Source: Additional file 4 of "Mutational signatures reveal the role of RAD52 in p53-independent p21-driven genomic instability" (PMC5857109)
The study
The authors use human cells lacking working p53, in which the cell-cycle inhibitor p21 (WAF1/Cip1) can be switched on with doxycycline (Tet-ON), and ask how long p21 expression affects DNA repair and DNA damage tolerance.

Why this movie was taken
It is the non-induced control (Tet-OFF) for the Li-Fraumeni cells, non-cancerous cells from a Li-Fraumeni syndrome patient; a separate movie shows induced cells. The cells carry a Polκ vector (GFP-Polκ in the figure legend); Polκ is a translesion DNA polymerase. Grey level is taken to be GFP-Polκ signal. One panel, live widefield imaging, 63x water lens. Damage is made within the nucleus with a pulsed 355 nm UVA laser along an 8 µm line. The printed clock runs from 0 to 924 s over 309 frames, so about 3 s per frame if evenly spaced. A scale bar is drawn but its length is not given. Whether the first frame is before or after the laser is not stated.

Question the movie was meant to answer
In cells without p21 induction, does the distribution of Polκ in the nucleus change after laser damage, and if so where and when?

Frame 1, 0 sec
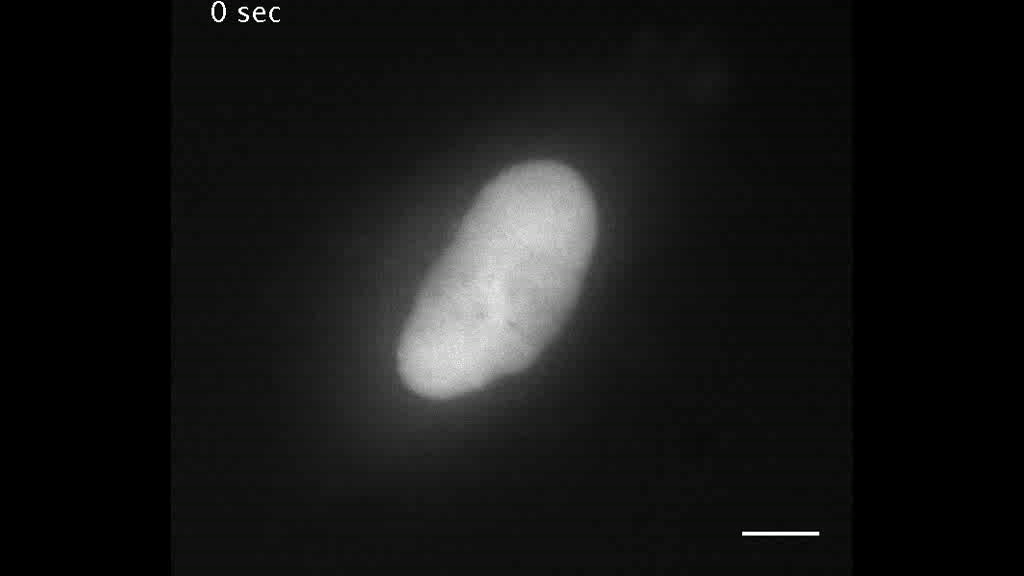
This Li-Fraumeni fibroblast-like cell holds its GFP-Polκ almost entirely in the nucleus, an intact, elongated interphase nucleus, with only a faint haze in the surrounding cytoplasm that is partly out-of-focus light. Polκ is a Y-family polymerase: its roomy active site lets it copy past certain damaged bases, at the price of fidelity. In other work, it is recruited through PCNA, the sliding clamp, particularly when Rad18 has ubiquitinated PCNA, and it also fills gaps left by nucleotide excision repair, so it can act outside S phase. p21 binds PCNA tightly and can compete with such partners. Here p21 is not induced and p53 is not functional, so PCNA should be largely open to Polκ. The pulsed 355 nm laser writes a line of lesions, probably including strand breaks and base damage, and tests whether the polymerase gathers there.

For now Polκ is spread through the nucleoplasm, with gentle unevenness that probably reflects nuclear thickness and chromatin density, and a few small weaker spots near the centre. No line of accumulation and no distinct replication-like foci stand out. That fits a mobile, mostly unbound pool, either before damage or too soon afterwards for recruitment to show.

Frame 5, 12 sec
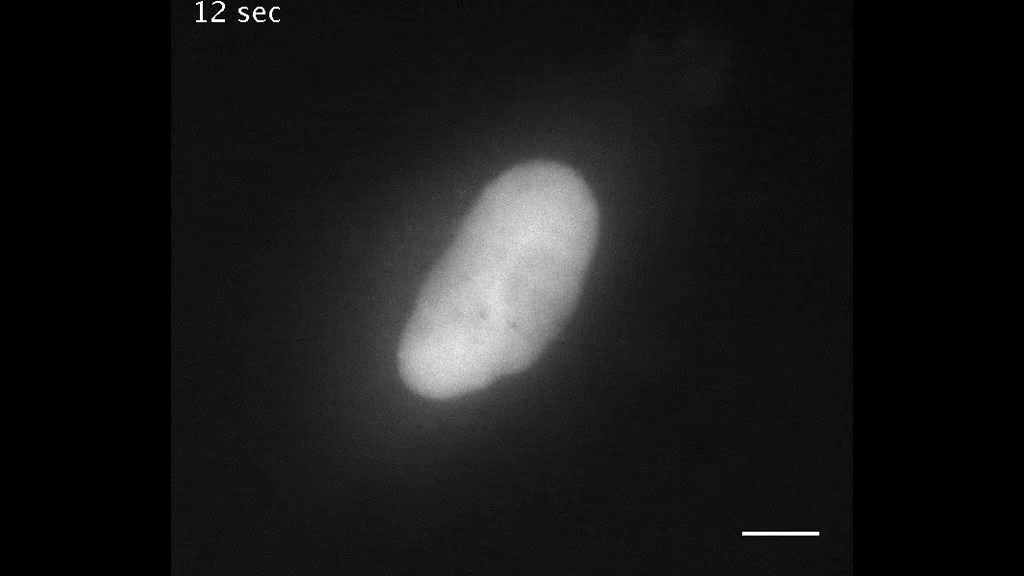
Polκ has not visibly redistributed in these 12 seconds: the polymerase still fills the nucleoplasm, with no line of enrichment and no new foci, and the nucleus keeps its shape and position. If the laser has already fired, Polκ is not gathering in detectable amounts within seconds. In other work, the earliest break sensors, such as PARP1, reach laser damage that fast, while a polymerase that depends on PCNA has to wait for the clamp to be loaded on processed DNA. If the laser has not fired, this is simply the baseline; the frames do not distinguish the two.

The two small Polκ-poor spots near the centre stay in the same place throughout. A freely diffusing nuclear protein would normally refill a bleached spot within seconds, so these are probably small compartments that exclude Polκ, such as dense chromatin or nuclear bodies, though an out-of-focus fold in the nuclear envelope is also possible.

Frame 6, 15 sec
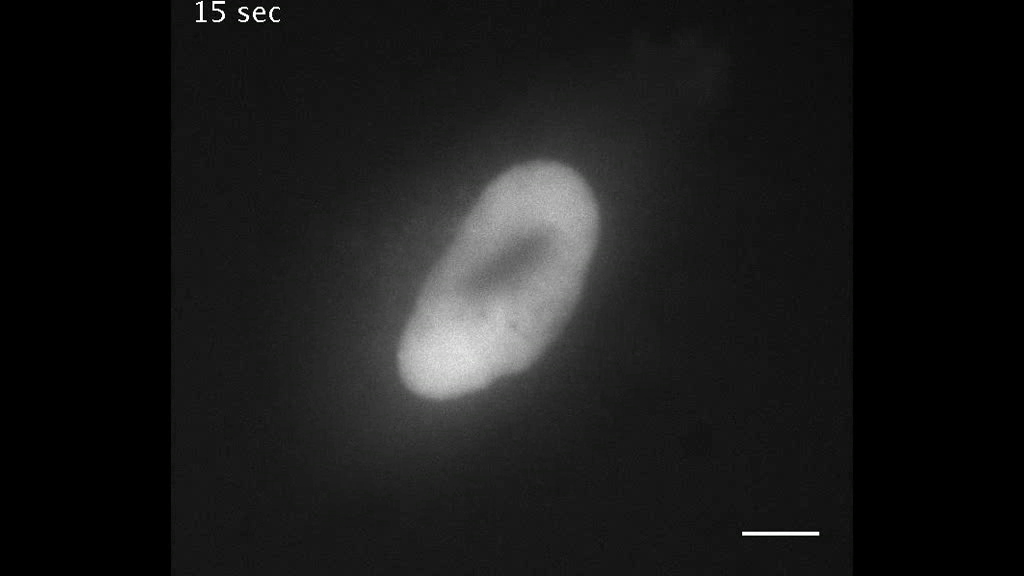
The laser has almost certainly fired between 12 and 15 seconds: an elongated band of Polκ signal loss has appeared across the middle of the nucleus, so the earlier frames were the pre-damage baseline. The band is most simply GFP bleached by the 355 nm pulses. Active expulsion of the polymerase is less likely, because signal also fell through most of the nucleus without brightening elsewhere to match.

The dimming is graded: the band has soft edges, the surrounding nucleoplasm is weaker, and the end of the nucleus farthest from the line keeps the most signal. That suggests bleached and unbleached Polκ are already exchanging by diffusion but have not yet fully mixed, as expected of a mostly mobile pool. The nuclear outline is unchanged, so there is no sign of gross rupture.

Polκ has not visibly accumulated on the damage. Bleaching could hide early binding, so refilling must be told apart from recruitment: diffusion should only level the band, whereas recruitment should raise it above its surroundings.

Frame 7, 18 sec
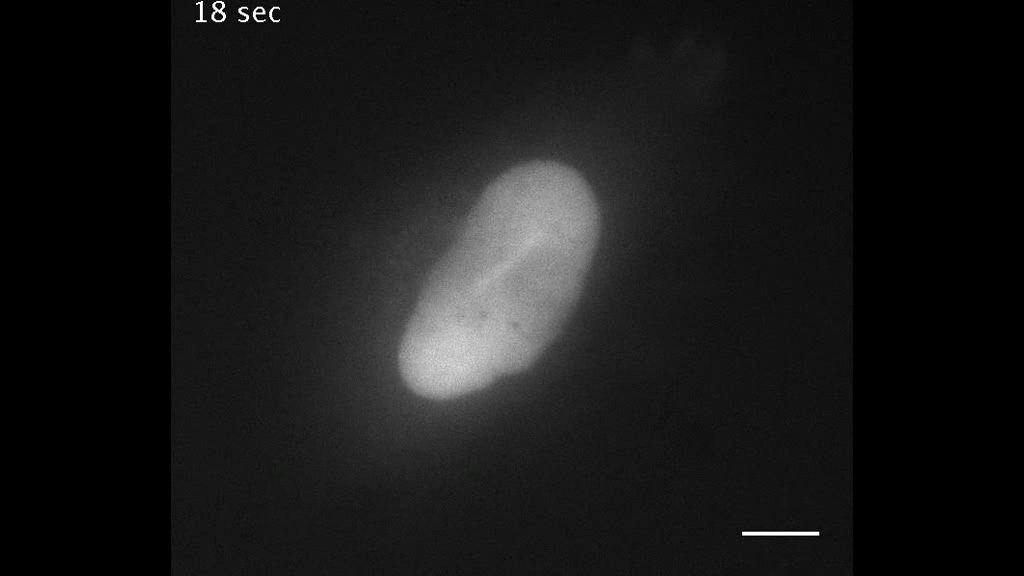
Polκ is now gathering on the damaged chromatin: within about 3 to 6 seconds of the laser, a thin line of polymerase has risen above the surrounding nucleoplasm along the axis of the bleached band. Free diffusion could refill the band but not overshoot it, so some Polκ is probably being held there by binding. The line is narrower than the band, as expected if lesions lie close to the laser track while bleached molecules had spread outward.

The rest of the band has largely refilled, confirming a mobile pool, although the far end of the nucleus is still richest in signal, so mixing is incomplete. The two small Polκ-poor spots persist.

This speed does not exclude PCNA as the anchor. In laser-damaged HeLa cells, XRCC1 arrives immediately and PCNA follows only about 2 to 10 seconds later (PMC2039748), so either early XRCC1-linked capture or the first loaded clamps would be fast enough; the movie cannot separate these. Laser-induced autofluorescence is unlikely, because a p21-induced cell of the same type in this study, bleached in a similar band, shows no line this soon after its laser.

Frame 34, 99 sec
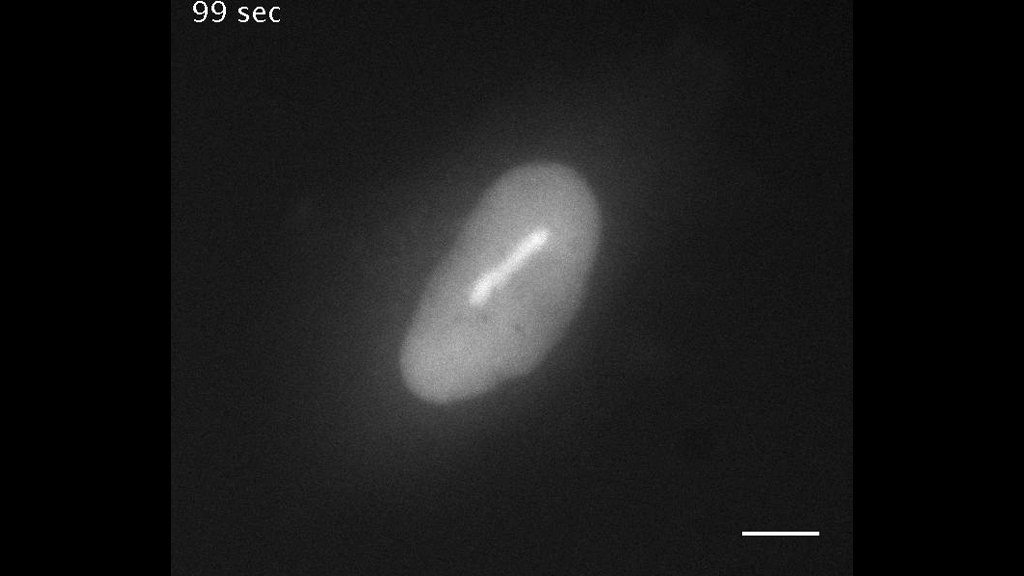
Polκ keeps loading onto the damaged chromatin, and the thin line has become a strong, sharply bounded stripe. The rise is steepest in the first 30 to 40 seconds and slower from about 60 seconds, as if free binding sites are filling or binding and release are nearing balance. This continued growth after the laser argues against autofluorescence as the main source.

The surplus at the far end of the nucleus fades as the rest evens out, so free Polκ has largely mixed within about a minute. The stripe nevertheless stays in place, with little sideways spread, so the polymerase is retained near the lesions, though individual molecules may still come and go. PCNA loaded at repair gaps, accessible without induced p21, is a probable anchor, but PCNA is not imaged here.

One end of the stripe becomes thicker, perhaps from denser chromatin or local chromatin movement. The nucleoplasm dims modestly, through some mix of recruitment and imaging bleaching.

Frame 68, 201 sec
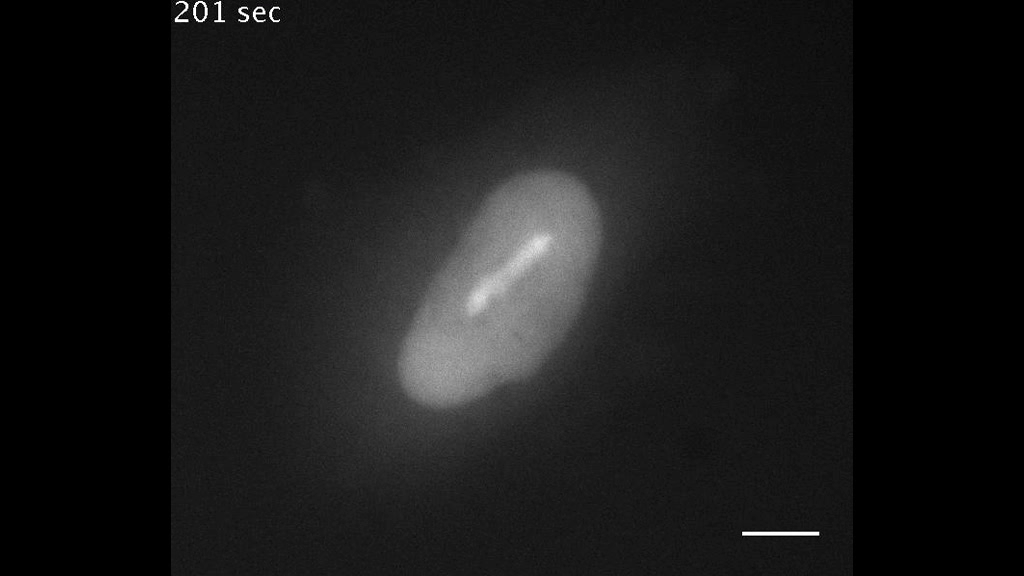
Polκ stops building up in net terms after about 117 seconds, and most of the fading that follows is shared with the free pool. By 201 seconds the two ends of the line lose roughly as much signal as the nucleoplasm, about a tenth, so imaging bleaching can explain them without net release. The middle loses about twice as much, so Polκ probably leaves there first, perhaps as early repair gaps are filled, or its chromatin thins out or moves slightly out of focus. Most binding sites evidently persist, since the line is still continuous three minutes after damage.

The damaged chromatin is meanwhile stretching: the line has become about a tenth longer than it was half a minute after the laser, while the nucleus keeps its length, and a slight step appears between its two thicker ends. In other work, PARP1 activity relaxes laser-damaged chromatin within seconds to minutes (PMC12913851), which could lengthen the line; uneven relaxation or cytoskeletal force could bend it.

The nucleus keeps its overall form, but a shallow indentation deepens on one side near the far end, probably through cytoskeletal force or a fold in the envelope. That end still looks slightly richer in Polκ, as it did before the laser, so part of the surplus I attributed to incomplete mixing is probably nuclear thickness. The Polκ-poor spots become slightly fainter, perhaps moving out of focus.

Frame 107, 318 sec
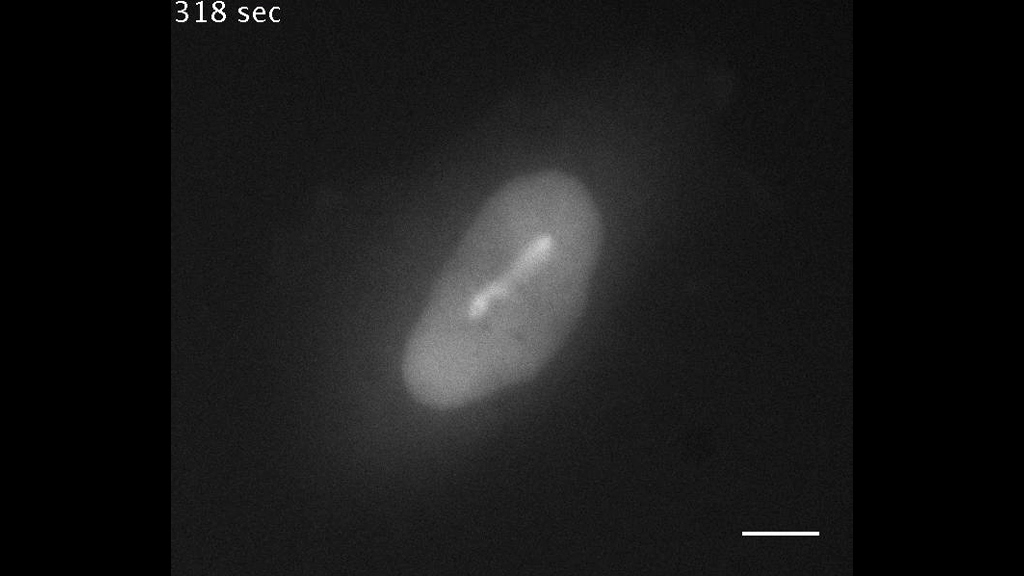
Polκ remains held on the damaged chromatin about five minutes after the laser, but that chromatin is being deformed further. The slight step already present in the line sharpens into a kink nearer one end from about 222 to 260 seconds, is strongest near 285 seconds, and is still clear now. The two parts shift relative to each other while the nucleus barely moves, so the bound polymerase is probably riding on locally moving or reorganising chromatin. The line also reaches its greatest length, about 12% more than half a minute after the laser, which fits relaxed chromatin, although force passed in from the cytoskeleton could contribute.

The ends of the line still fade only about as much as the nucleoplasm, roughly a tenth over these two minutes, so they have shown little net release. The narrow link beside the kink loses nearly 30%, which hints at local Polκ release, stretching of the chromatin that carries it, or tilting out of focus.

The envelope indentation becomes shallower again, so it was a reversible deformation rather than progressive folding. The Polκ-poor spots remain visible, so their earlier fading was probably a focus effect.

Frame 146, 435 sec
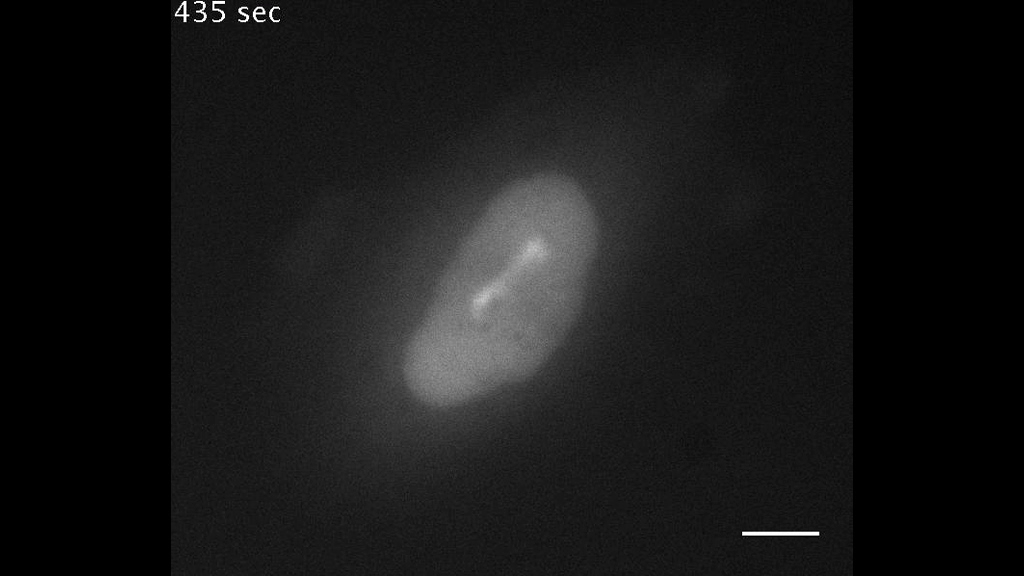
Polκ is now clearly leaving the damaged chromatin on balance. Between 318 and 435 seconds the line loses about a quarter of its excess signal while the nucleoplasm dims by only 6%, so bleaching no longer explains the decline and release must outpace binding, perhaps as repair gaps are filled and anchors unload. The loss is similar in the middle and towards both ends, so the middle is not releasing faster in this interval; it was already the weakest part. One end patch stays compact and becomes the brighter of the two, while the other broadens into a diffuse cap as it dims, through chromatin spreading locally or tilting out of focus.

The damaged chromatin also reverses its earlier stretching. The line shortens by about 12% and its end patches draw closer together, while the nucleus shortens by only about 2%. In other work, chromatin at laser damage relaxes and later recompacts, which could explain this, though tilt could too. The kink relaxes gradually over the same period without vanishing, so it was largely a passing deformation.

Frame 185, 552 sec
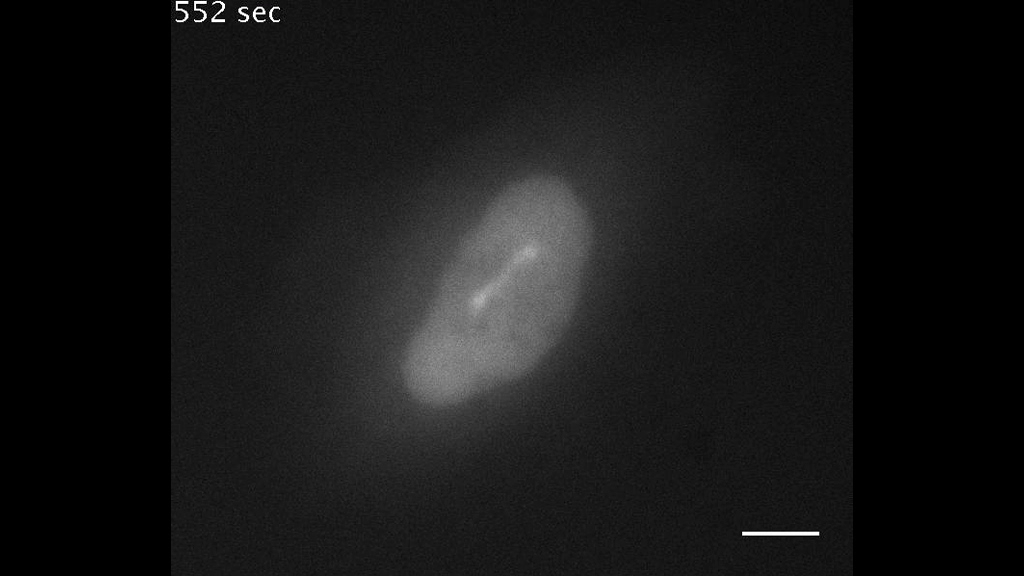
Polκ keeps leaving the damaged chromatin, and about a third of what was still held two minutes earlier is gone by nine minutes after the laser. The nucleoplasm dims by only about 4% over the same time, so net release, not bleaching, dominates. The loss runs along the whole line: the middle and the broader end patch each fall by about a third and the brighter, compact patch only slightly less. The broad patch also narrows, leaving two small clusters joined by a thin link. The similar loss everywhere suggests that the clusters differ from the link mainly in how many binding sites they hold, rather than in how fast they let Polκ go, although a tilt out of focus could alter the pattern.

The damaged chromatin continues to shorten, by about another 7%, more slowly than before but more than the nucleus does. That fits continuing recompaction, with loss of Polκ from the outermost lesions as an alternative. The nucleus narrows slightly and its flank beside the line becomes gently concave, probably under cytoskeletal force, without visibly bending the line again.

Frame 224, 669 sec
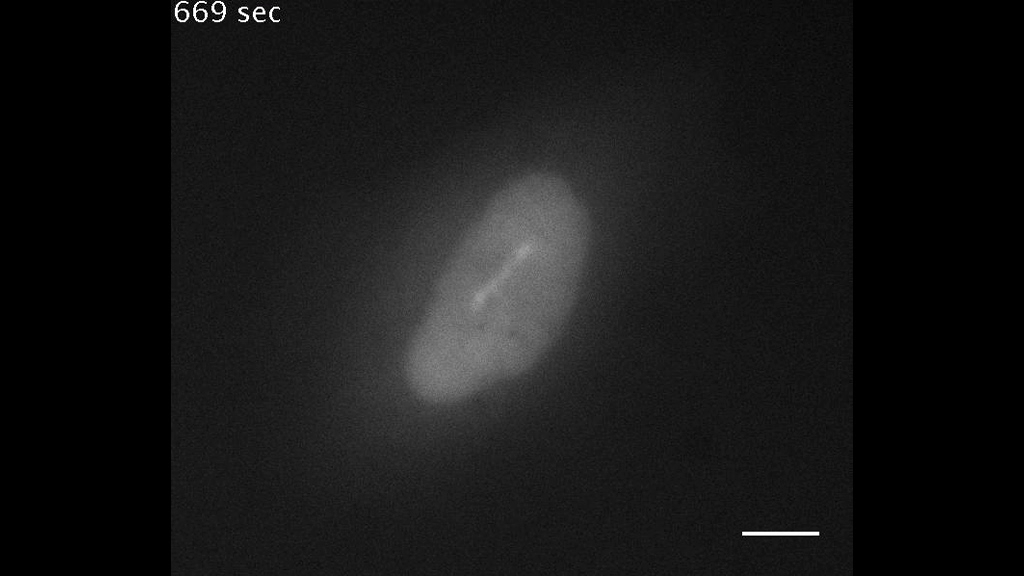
Polκ keeps leaving the damaged chromatin on balance, and by about eleven minutes after the laser only a thin, weak line stands above the nucleoplasm. The loss is gradual and greatest in the two end patches, which fade toward the level of the link between them, leaving the line more even. The nucleoplasm dims far less over the same time, so bleaching alone is a poor explanation, and the still-visible Polκ-poor spots argue against a general loss of focus. More likely, the richer sites are losing Polκ as repair gaps are filled and anchors such as PCNA unload, although a local tilt could contribute.

The line keeps its place and nearly its full length, so the remaining polymerase is still held near the original lesions. The nucleus flexes slightly: the concave flank beside the line straightens while the notch near the far end sharpens, probably through cytoskeletal force, without bending the line.

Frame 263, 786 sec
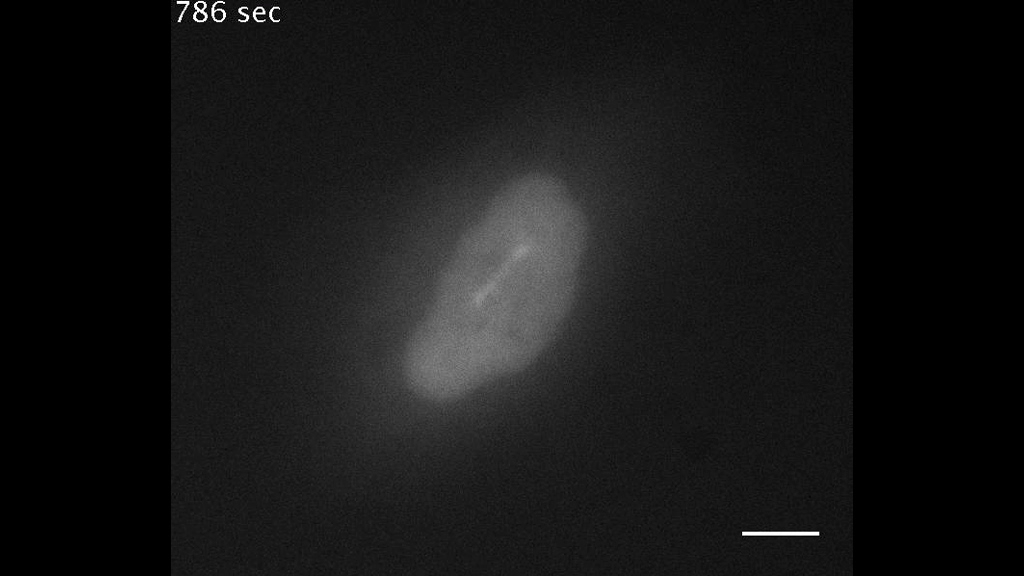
Polκ is still leaving the damaged chromatin, but more slowly, and a thin continuous line remains almost 13 minutes after the laser. Over these two minutes the line loses about a fifth of its excess signal, with no abrupt step, whereas the nucleoplasm dims by only about 5%. Bleaching therefore explains a minority of the loss and net release still dominates, at a lower rate than before. The slowing suggests that the quickly repaired sites have mostly let go, leaving Polκ on slowly repaired lesions or on clamps not yet unloaded, with individual molecules perhaps still exchanging. The two end patches stay a little stronger than the link, so the line has not become as even as I suggested.

The line keeps its place and direction and shortens by only a few percent, so the damaged chromatin is no longer changing shape much. Meanwhile the flank beside the line turns concave again, opposite the persistent notch, giving the nucleus a slight waist. This recurring flexing probably reflects cytoskeletal force. The Polκ-poor spots become harder to see by the end, so a small focus shift may also lower the line's contrast.

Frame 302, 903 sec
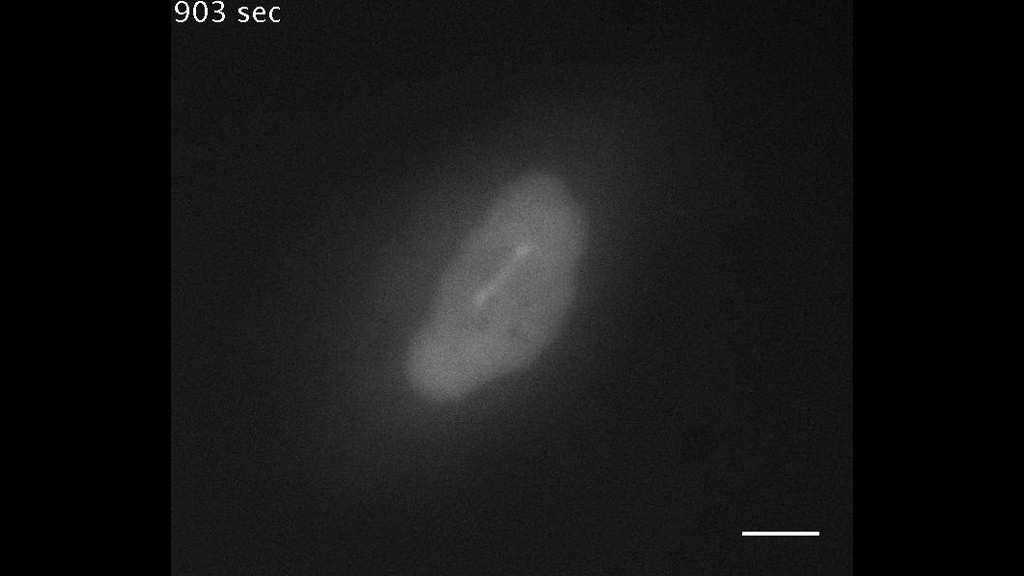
Polκ is close to a slow steady state on the damaged chromatin: almost 15 minutes after the laser a faint, continuous line is still held there, only slightly weaker than two minutes before. The end patches, especially the one that was already stronger, still stand out a little from the link. The nucleoplasm also dims slightly, so bleaching could account for much of the remaining decline, with some slow release. What persists is probably Polκ exchanging at slowly repaired lesions or on clamps not yet unloaded, which the absence of induced p21 would leave accessible, though this control alone cannot show p21's effect.

The Polκ-poor spots become clearer again from about 846 seconds without the line recovering, so the focus shift I suggested explains little of its weakening.

The damaged chromatin keeps its place and length. The notch near the far end becomes shallower while the slight waist remains, so the nucleus still flexes gently without disturbing the line.

